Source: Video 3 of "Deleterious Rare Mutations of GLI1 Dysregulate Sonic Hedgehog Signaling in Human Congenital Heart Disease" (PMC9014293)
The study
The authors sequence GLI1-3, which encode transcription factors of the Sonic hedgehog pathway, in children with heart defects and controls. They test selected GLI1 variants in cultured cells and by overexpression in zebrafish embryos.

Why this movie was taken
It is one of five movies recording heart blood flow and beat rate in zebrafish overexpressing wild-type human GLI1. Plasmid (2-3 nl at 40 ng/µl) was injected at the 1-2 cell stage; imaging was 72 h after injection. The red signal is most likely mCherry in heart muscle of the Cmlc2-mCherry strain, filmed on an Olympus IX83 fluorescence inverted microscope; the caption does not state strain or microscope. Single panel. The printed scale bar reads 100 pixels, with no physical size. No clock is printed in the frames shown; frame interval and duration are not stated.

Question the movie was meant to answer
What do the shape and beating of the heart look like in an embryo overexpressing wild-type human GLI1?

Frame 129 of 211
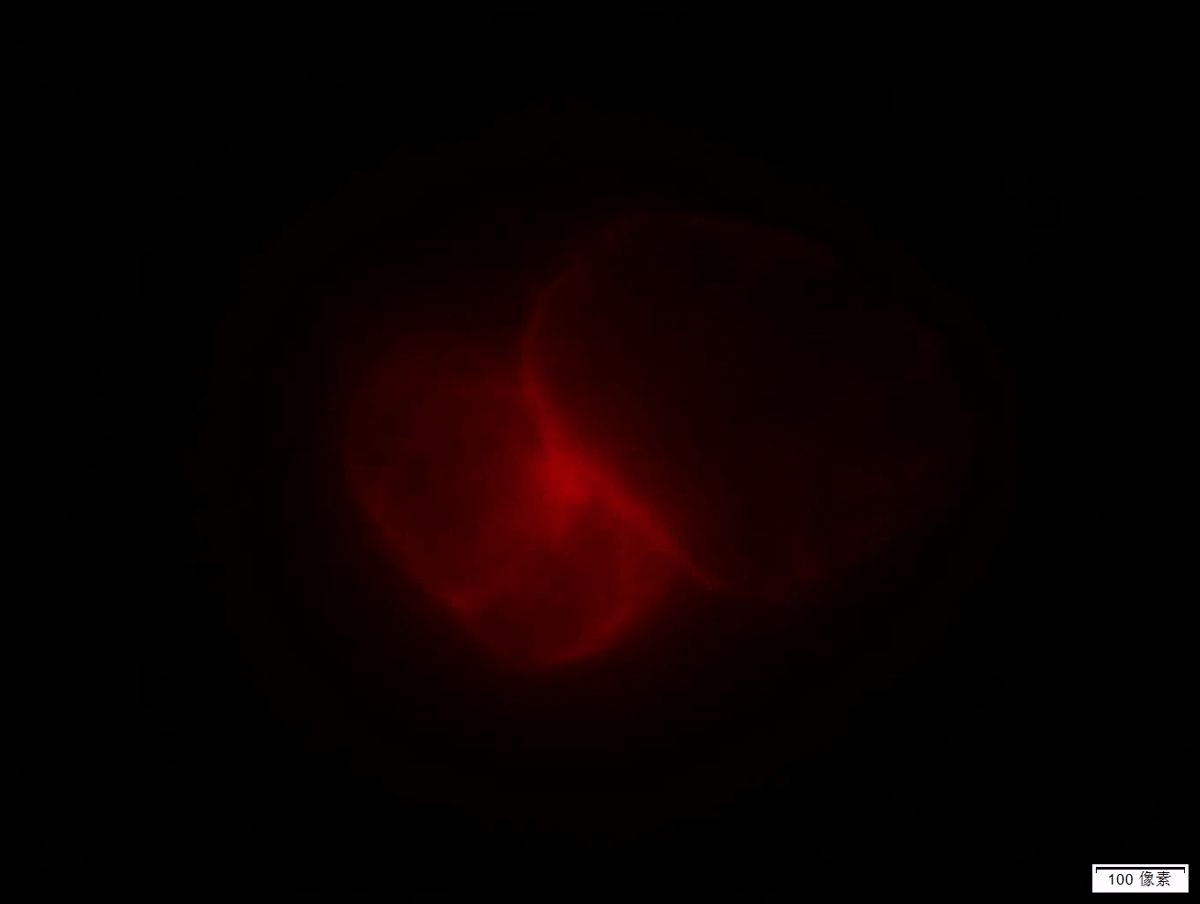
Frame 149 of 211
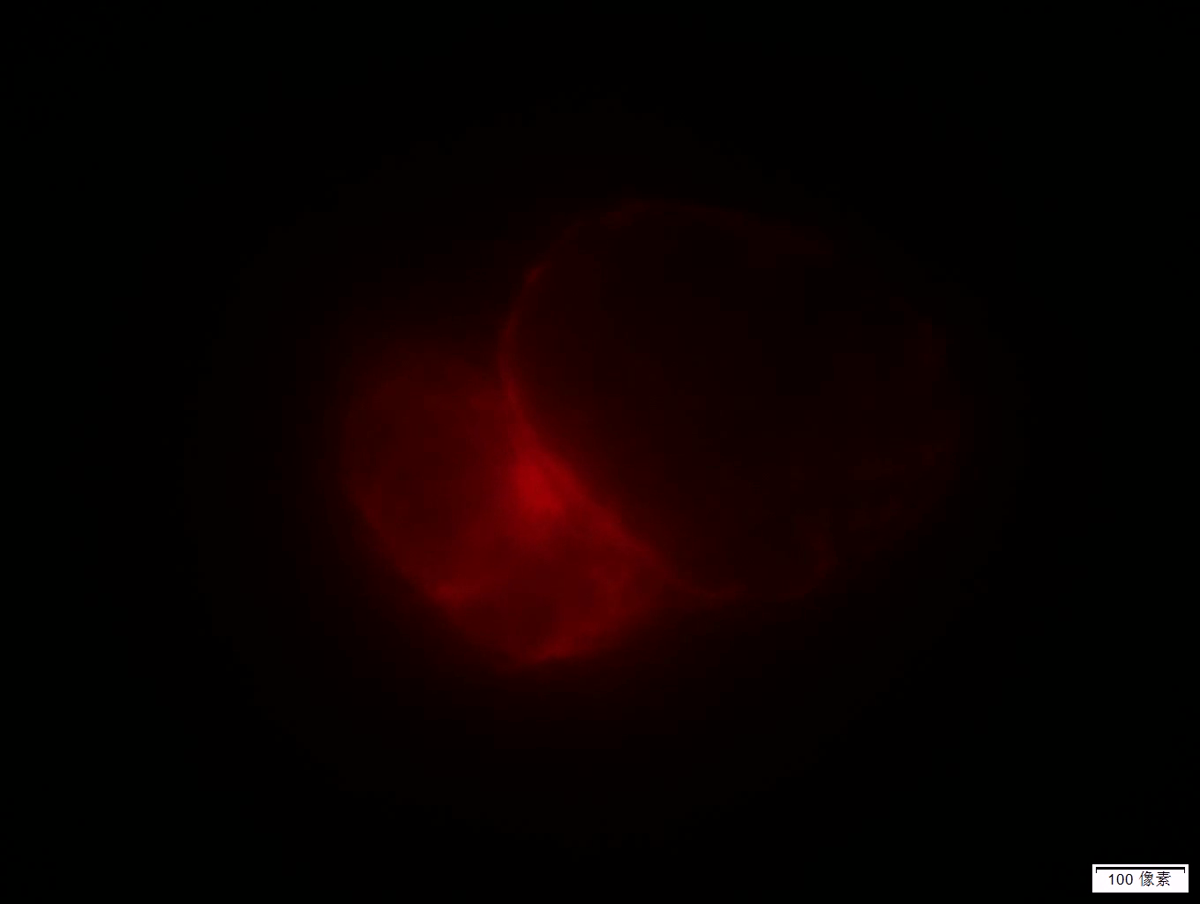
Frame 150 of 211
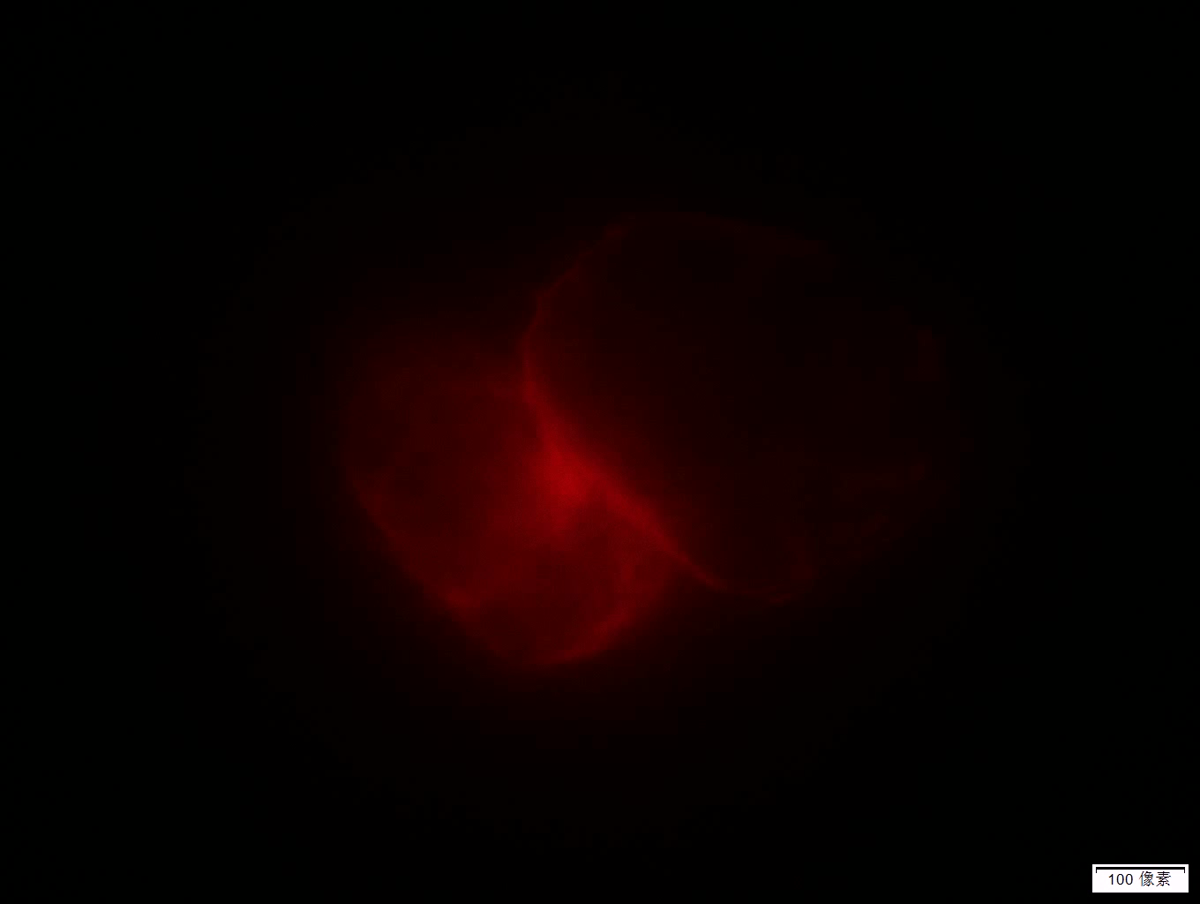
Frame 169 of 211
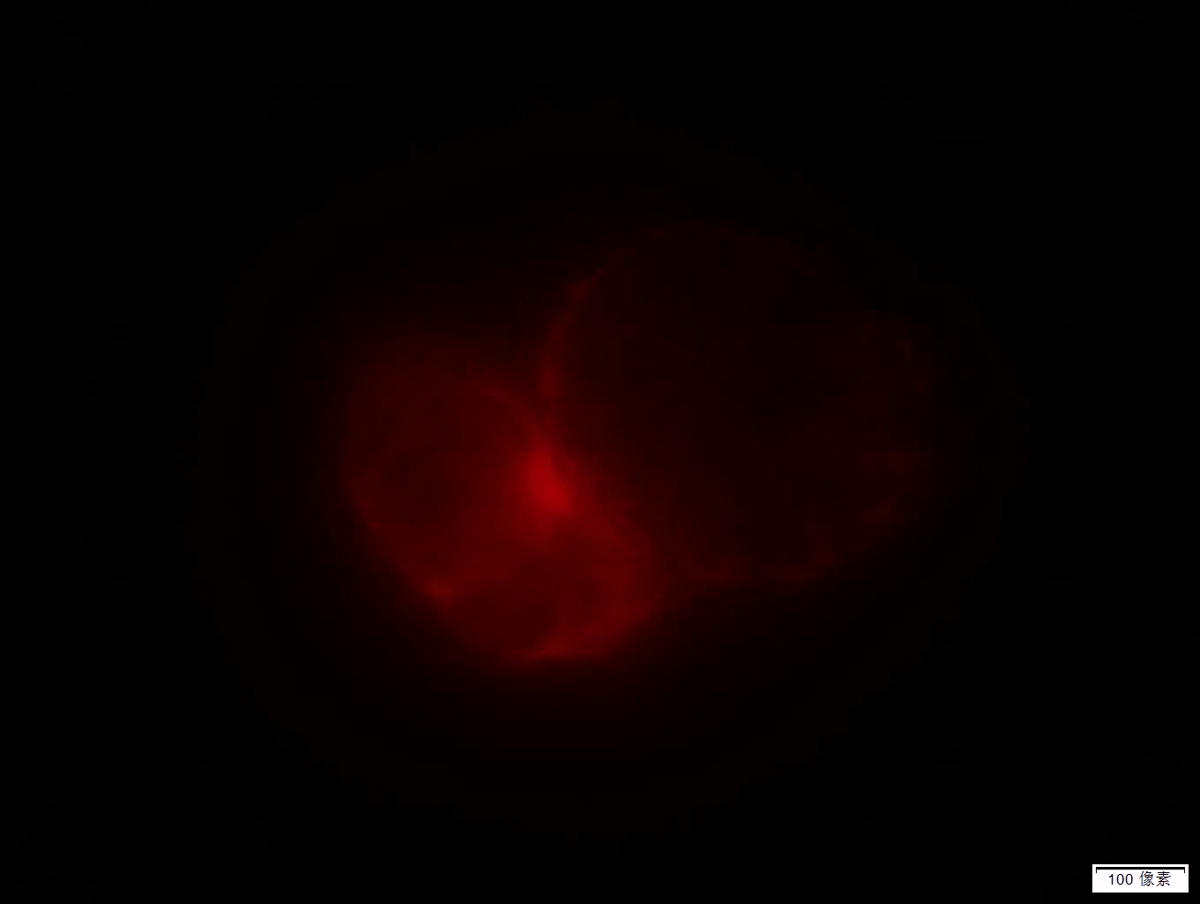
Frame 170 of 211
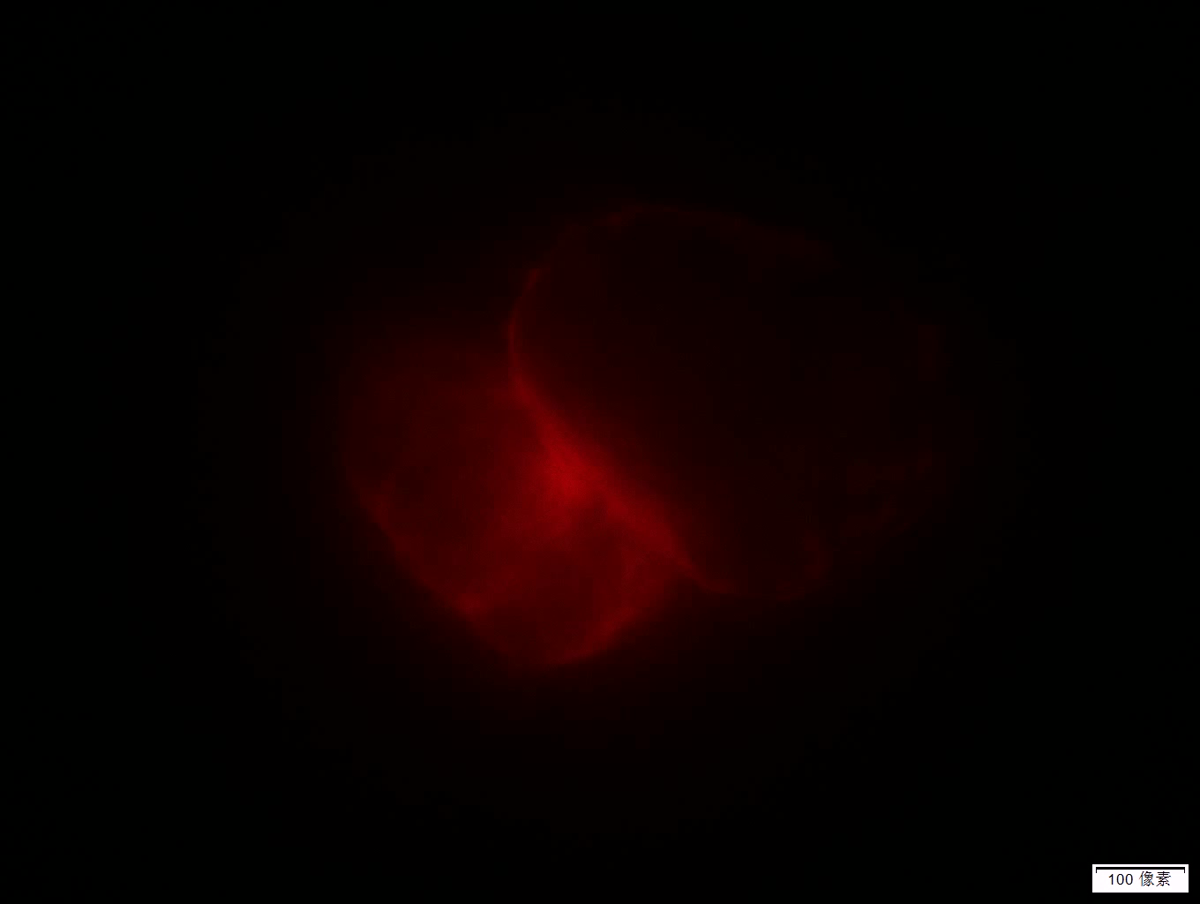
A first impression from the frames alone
Beat spacing changes from nearly even to short-long-short-long, and the alternation survives correction for held images. Seen: atrial onsets near 20-22, 43, 64, 86-87, 108, 127, 150, 169 and 194 give early cycles of about 21-23 file frames, then 19, 23, 19 and 25. The kymograph shows the same unequal gaps. If the held images (three file frames per ten) are padding and only distinct images are counted, the last four cycles become about 15, 19, 15 and 19, after roughly 17-19 earlier. The pattern is therefore at least as regular under that reading. The active part of each beat stays about 6-8 frames, so the change lies in the rest. Inference: alternating pacemaker exit, two competing inflow pacemaker sites, or block of every few impulses leaving the pacemaker could do this. Ordinary variability is also possible with only four cycles. Published loss of Hedgehog signalling changes the pacemaker-bearing inflow muscle, so a rhythm effect is plausible, but overexpression is the opposite manipulation.

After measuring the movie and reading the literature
Slow fish heart beats unevenly, briefly long-short
In one of five filmed zebrafish hearts, slow and malformed, the last four gaps between beats really do run short-long-short-long and this is not made by repeated images in the file, but four gaps in one animal cannot tell an alternating rhythm from ordinary irregularity.

What decides between a rhythm and chance, a long timestamped recording with vector-injected siblings and a map of where each impulse starts, does not exist here. What follows is one embryo, nine intervals, four of them alternating, and 0 of 4 other movies agreeing.

The heart is slow and malformed: a large dim atrium and a small bright ventricle (Fig. 5C). Do its beats come short-long-short-long late in the movie?

First the clock. Every tenth image is shown three times. During movement the heart advances about three steps on entering a repeat and one on leaving, so two lost frames were replaced by the next image. Encoding inflates the step into a repeat at rest, so the stronger proof is the regular heart of Video 1: it is nearly periodic at 5.483 frames if each repeat is dated to its last frame (R2 0.85), and worse under the other datings (0.51-0.72). The first reader's distinct-image correction is wrong, though its conclusion that the unevenness survives is right.

With corrected times the intervals are 21.9, 20.7, 22.7, 21.3, 19.1, 23.1, 19.1 and 24.6 frames, after a first of about 22.4. A simulated even heart returns deviations of at most 0.16. Relaxation runs at the same pace in beats 3-9, so no stall is seen there. Scatter rises from 0.8 to 2.8 frames at unchanged mean, while contraction length stays nearly constant.

Is it a rhythm? Some tests give p 0.01-0.05, with a statistic chosen afterwards; others give 0.13 and 0.62. The run amounts to two early beats (129, 171) and one late (196). Movement at onset is the same after short and other intervals, so no second origin is visible, though a small shift would be missed. Exit block fails the arithmetic. The jolt at frame 143 is a near-rigid shift. Videos 2, 4 and 5 show no clear alternation, with poorer alignment.

The source paper says only that beat rate is abnormal; text, Fig. 5 and the whole supplement contain no rate or interval. Slow, irregular zebrafish hearts are known, nearest in smo mutants, with reduced rate and occasional arrhythmia; raising Hedgehog left inflow cell number unchanged. Drugs and hcn4 mutation also disturb rhythm.

Seen: real uneven spacing in 1 embryo. Untested: cause, and any role of GLI1. Best reading: irregular pacing of a slow, sick heart (about 65%); true alternation about 20%.

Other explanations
The deciding tests (hundreds of beats with timestamps; inflow calcium or voltage maps; vector controls) cannot be run on this material.
1) True alternating rhythm (pacemaker period-2 or two inflow sites), about 20%. For: last four intervals, p values above. Against: 4 intervals in 1 embryo; no change of onset map (although one-frame resolution and blur could hide a small shift); 0 of 3 other abnormal movies.
2) Exit block of some impulses, about 7%. For: 22.7-21.3-19.1, then 23.1-19.1, then 24.6 looks like shortening groups before a pause. Against: sums 63.1 and 42.2 imply different hidden periods if one impulse is dropped per group (15.8 against 14.1); a simple dropped impulse would double an interval (inference).
3) Movement or stimulation of the embryo affecting timing, about 5%. The one-frame jump at 143 lies inside the 23.1 interval; atrium and ventricle shift the same way by about 1.5-2.5 x 2.5-4 half-resolution pixels and undoing it removes about 80-90% of the ventricular difference (less in the atrium, 40-65%), so it is a twitch or bump, not a beat. It does not coincide with the other uneven intervals.
4) Time-base artefact, about 3%. Against: checks. For: unrecorded stall in motionless rest not strictly excluded.

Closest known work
Nearest: PMC12863301 (opened): zebrafish smo mutants (reduced Hedgehog) have an enlarged inflow tract, reduced heart rate and occasional arrhythmia; raising Hedgehog (shh mRNA, SAG) did NOT change inflow cell number. Same: Hedgehog pathway, slow and sometimes irregular zebrafish heart. Differs: loss, not gain; no interval series in passages read. What is left as new: only a measured interval series, irregular and briefly short-long, in one GLI1-overexpressing embryo.
PMC8169207 (opened): mouse Smo mesoderm knockout, 49 against 158 b.p.m., reduced sinoatrial genes. Differs: loss of function, mouse.
PMC2664803 (opened): terfenadine slows zebrafish embryos and increases beat-interval variation. Same: slow and irregular. Differs: drug; no alternation in passages read.
PMC7367351 (opened): sinoatrial pauses in about 10% of 2 dpf embryos; hcn4 mutation raises the odds; ivabradine lowers rate and raises variability. Differs: genes; no alternation.
PMC8533103 (opened): video measurement of interval regularity; method.
PMC7914448 (opened): review; abnormal heartbeat in isl1 mutants, bradycardia and pauses with hcn4 knockdown; shh mRNA increases atrial and ventricular cardiomyocytes.
PMC12905712 (not opened; abstract): human sinoatrial Wenckebach.

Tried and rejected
Distinct-image count as time base: rejected in Video 1 (R2 0.51 against 0.85). Held images as stale copies: rejected (R2 0.56). Frame 143 as an extra beat: rejected, near-rigid shift. Hidden constant period with dropped impulses: arithmetic fails. Different contraction pattern on short and long beats: none found; frame 86 differs only because it is caught earlier in phase. Hidden camera stall: not seen. Alternation in Videos 2, 4, 5: not found, with limited power. Raw step-size ratio as proof of lost frames: withdrawn as sole evidence, since at rest it is inflated by encoding. A check failed with an indexing error and was rerun as a check.

